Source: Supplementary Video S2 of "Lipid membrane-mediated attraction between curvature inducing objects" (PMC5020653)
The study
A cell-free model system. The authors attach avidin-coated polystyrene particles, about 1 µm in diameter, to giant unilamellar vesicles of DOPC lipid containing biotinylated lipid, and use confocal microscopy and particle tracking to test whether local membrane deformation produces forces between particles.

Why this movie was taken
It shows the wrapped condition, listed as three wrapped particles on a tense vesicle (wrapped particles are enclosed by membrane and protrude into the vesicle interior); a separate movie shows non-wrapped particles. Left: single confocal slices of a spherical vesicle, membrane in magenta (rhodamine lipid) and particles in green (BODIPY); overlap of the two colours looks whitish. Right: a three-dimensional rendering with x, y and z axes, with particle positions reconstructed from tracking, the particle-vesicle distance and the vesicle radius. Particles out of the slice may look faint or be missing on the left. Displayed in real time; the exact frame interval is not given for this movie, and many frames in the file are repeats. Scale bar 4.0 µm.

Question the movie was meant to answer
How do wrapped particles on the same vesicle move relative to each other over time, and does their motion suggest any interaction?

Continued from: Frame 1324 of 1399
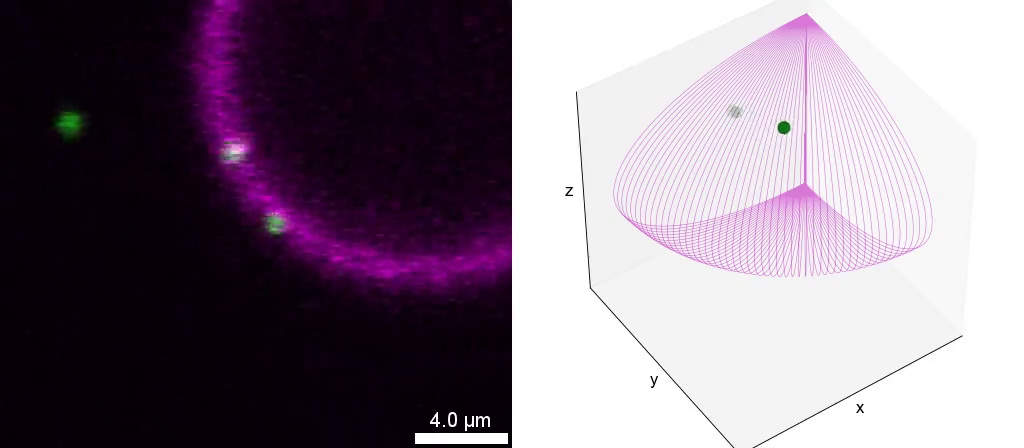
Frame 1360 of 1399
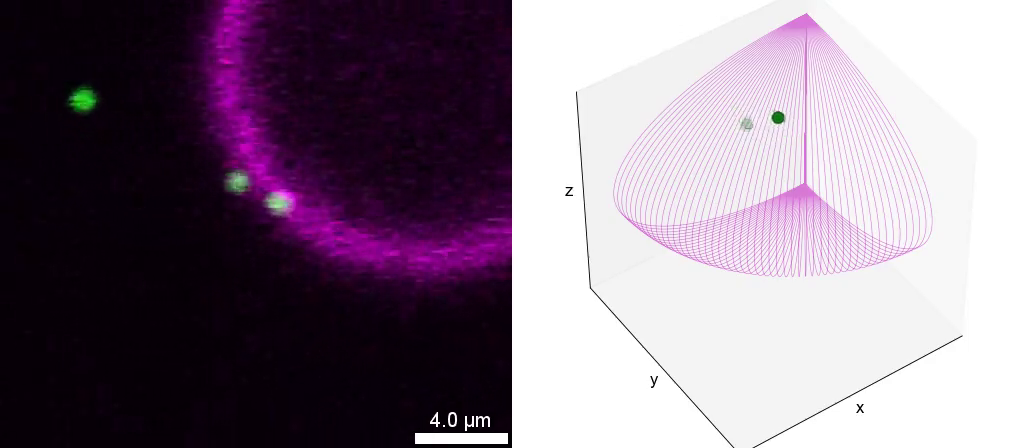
The separated particles come back toward each other, so their escape was no permanent parting. Their in-slice gap holds at about 3.4–3.6 µm, then falls through 3.1 to 2.2 µm, fastest around the middle, and fluctuates to end near 2.0 µm. The upper particle slides roughly 1.2 µm down the contour, while the lower one moves up by somewhat less. The contour shrinks from about 8.8 to 8.4 µm in radius as the slice moves away from the equator, which can account for part of the lower one's shift but not for the upper one's slide.

Return from more than three particle diameters fits a reversible attraction, but the pause at wide separation followed by a quick approach also fits Brownian motion. They have not regained the 1.1–1.3 µm contact.

The lower particle fades, then brightens and regains rhodamine on its luminal side, consistent with returning to focus. The upper one now lies about 1 µm outside the contour with weaker rhodamine overlap, probably because its depth differs; some of the closing may therefore be projection, and unwrapping is not shown. The third particle remains untracked.

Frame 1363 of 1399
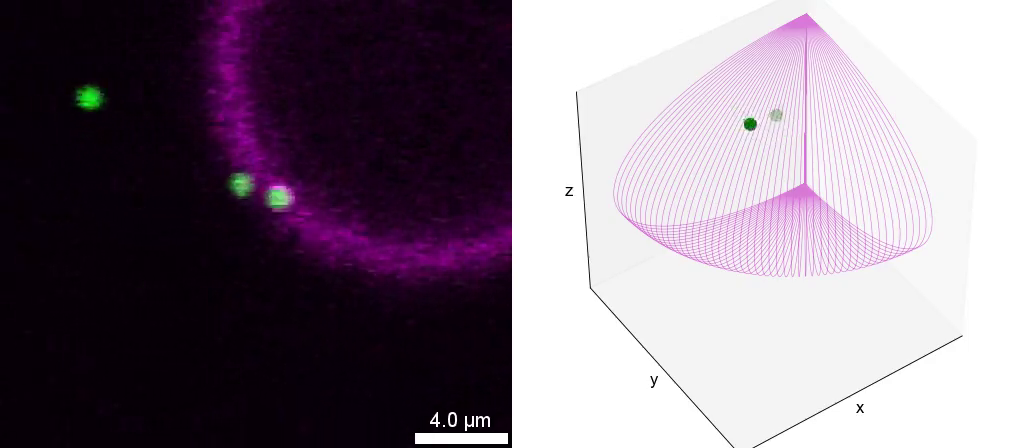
The two tracked particles edge slightly closer, a step no larger than thermal motion should produce. Their in-slice gap shrinks from about 2.0 to 1.7 µm, as each shifts a little toward the other along the fluid bilayer. It stays wider than the earlier 1.1–1.3 µm contact, so they have not clearly re-paired. The BODIPY-labelled particle in the surrounding fluid is a useful comparison: it has no rhodamine signal or visible link to the vesicle, yet moves about 0.3 µm over the same interval. A change this small therefore needs no membrane-mediated force, although it continues the earlier return and remains compatible with a weak attraction.

The lower particle keeps rhodamine on its luminal side, consistent with enclosing membrane. The upper one still lies just outside the contour and looks more BODIPY-dominated; a different depth explains this as well as unwrapping would, so its wrapping cannot be judged here. The third particle remains untracked.

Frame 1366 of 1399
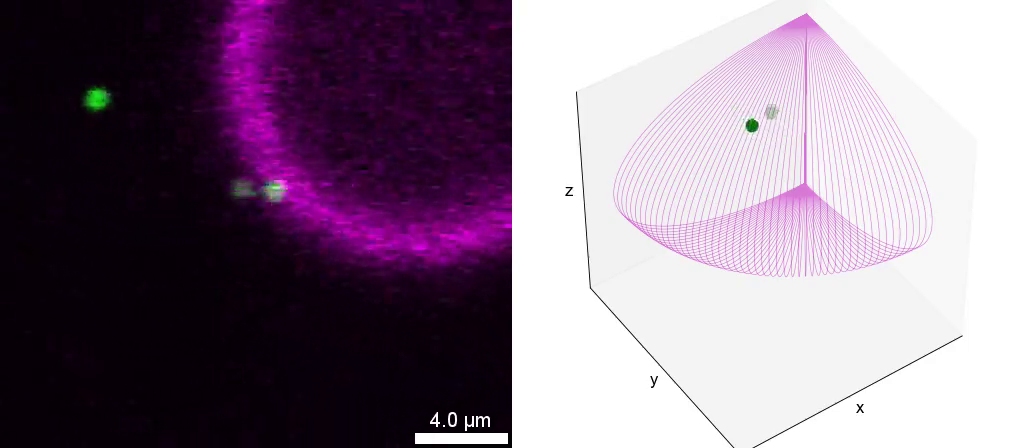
The two tracked particles close almost to their earlier contact range, their in-slice gap shrinking from about 1.7 to 1.3 µm. Most of this comes from the lower particle moving about 0.4 µm toward its partner. The unbound BODIPY particle moves nearly as far, so this step alone needs no attraction. Still, return to near contact after separating to about 3.5 µm is what a weak, reversible membrane-mediated attraction could produce, if these are the same two particles.

Depth limits that reading. The upper particle dims and lies farther outside the contour, while the rhodamine band shifts inward, broadens and gains haze on its luminal side. The slice may therefore now cut the vesicle farther from its equator, leaving that particle at another depth and the true gap wider than it looks. The lower particle keeps strong rhodamine overlap, consistent with wrapping; the upper one's state cannot be judged. The third remains untracked.

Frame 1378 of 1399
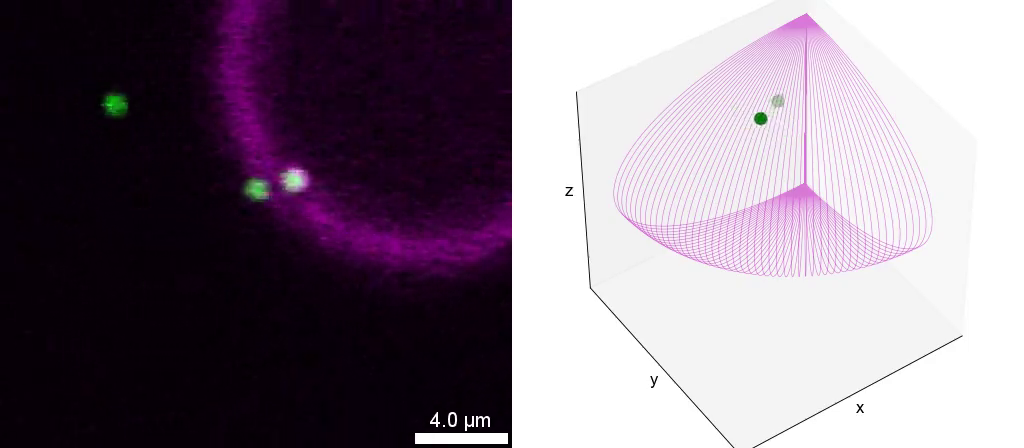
The two tracked particles back off from near contact but do not part, so the last approach did not lock them together. Their in-slice gap opens quickly from about 1.3 to 1.8 µm, then eases to 1.6–1.7 µm, and the line joining them turns by roughly 15–20°. The unbound BODIPY particle moves about 0.8 µm over the interval, so changes this small need only thermal motion; staying close remains compatible with weak attraction.

The rhodamine-labelled membrane thins and shifts outward, suggesting the slice now cuts nearer the vesicle's equator. The inner particle lies toward the lumen with rhodamine overlapping it and fringing its edge, the clearest support here for wrapping. The outer particle brightens as it comes into focus, yet stays BODIPY-dominated on the outer side of the contour, with only slight rhodamine facing its partner. That weakens my depth explanation: incomplete wrapping is possible, though residual depth differences or channel timing could mimic it. The third remains untracked.

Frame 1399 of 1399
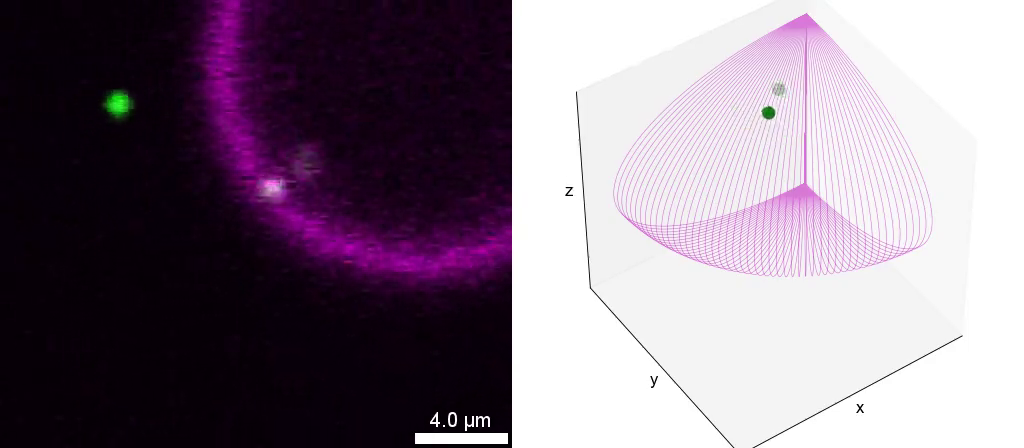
The two wrapped particles end the movie as close neighbours, neither locked together nor dispersed. Their in-slice gap dips to about 1.5 µm, widens to 1.8 µm by mid-interval, then holds near 1.7–1.8 µm while the line joining them turns by roughly 20°. The outer particle moves onto the contour and gains strong rhodamine overlap, as its partner fades and appears up to 1.9 µm luminal to it. The contour widens from about 8.2 to 8.6 µm in radius, so one shift of the slice toward the vesicle's equator explains both changes, and I withdraw my suggestion that the outer particle was incompletely wrapped. Before it fades, the luminal partner carries more rhodamine than the contour itself, well away from it, the clearest sign here of an enclosing membrane; the unbound particle stays nearly rhodamine-free. The partner now lies at another depth, making the true separation probably above 2 µm.

Over the whole movie, a long close association, an escape to about 3.5 µm and a return best fit a weak, reversible attraction, plausibly mediated by membrane deformation. The pair moves quickly enough when apart that free diffusion alone would be unlikely to keep it close for so long. Uncertain identities and depth, and the untracked third particle, still keep this single movie from measuring the force.

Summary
This is a passive, cell-free system. Avidin–biotin adhesion pays for bending a fluid DOPC bilayer around each particle, while the bilayer lets wrapped particles diffuse along it. Overlapping deformations could produce forces between them.

Two particles start about 1.4 µm apart (frame 1), and three are spread along the membrane by frame 112. The visible two wander between 1.8 and 3.3 µm (157–289), regroup with the third into a loose, flexible cluster (304–400), open to about 3.0 µm (487–556), then rearrange between chain and triangle (574–775). From about 631 to 1243 two particles stay 0.9–1.4 µm apart in the slice while pivoting; the third is last tracked at 775. The tracked pair then separates to about 3.5 µm (1324–1333), returns to 1.3–1.5 µm (1366) and ends near 1.7–1.8 µm (1399).

The vesicle's centre hardly moves sideways, but its contour shrinks from about 12 to 8.4 µm in radius and broadens, so the slice moves away from the equator. Particles outside the contour are then nearer the equator, and gaps running across the contour understate true separation. Rhodamine on most particles is well above that on the unbound particle, supporting wrapping, with no convincing unwrapping.

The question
The movie answers it partly. It clearly shows that wrapped particles move freely relative to each other, approaching, pivoting, separating and returning without permanent locking (frames 364, 670, 1324, 1399). The long close association (631–1243), escape and return (1324–1366) suggest a weak, reversible attraction, plausibly membrane-mediated. When apart, the pair's spacing changes so fast that freely diffusing particles with the same mobility would almost never stay within 2.3 µm for that long; even at a quarter of that mobility it would be uncommon (about one in twenty). In the movie of non-wrapped particles, close approaches below 1.6 µm lasted at most about 40 file frames, although mobility and frame interval may differ. Known work agrees that particles adhered to and deforming giant vesicles attract over several diameters (PMC11363220). Release argues against bridging, because biotin–NeutrAvidin bonds are essentially irreversible at room temperature (PMC10214445).

The movie does not measure a force. Hidden depth, identity gaps (images merge near 1051–1060) and the often-untracked third particle limit the reading. Pooled three-dimensional tracks, giving separation statistics against free diffusion and the non-wrapped condition, are needed.

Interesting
First, the close pair turns by up to about 100° without parting (817–1147), but the constant in-slice gap is partly an illusion. On a sphere of 12 µm radius, the pair is about 1.1 µm apart when aligned along the contour and 1.7–2.0 µm apart when aligned across it. It is therefore a loose association more than a fixed contact, as a membrane-mediated attraction with some range would give; rolling adhesion fits less well. I am moderately sure, since this assumes an unchanged vesicle radius. Fast volumetric imaging would test it.

Second, the third particle joins and leaves while the other two stay close (574–775). Forces among three deformations may not simply add, as found for spheres pressed under vesicles (PMC11363220), but chance or loss of focus could explain this. Confidence is low. Compare pair energies on vesicles carrying two and three particles.

Third, late in the movie a nearly rhodamine-free particle moves in the outside fluid, by about 0.8 µm over 1366–1378. It is an internal reference twice over: it shows that channel bleed-through is small, and it could reveal the drag that the membrane adds to wrapped particles. I am fairly sure it is unbound, but it may differ in size or be carried by flow. Drift-corrected mean-square displacements in three dimensions would test this.

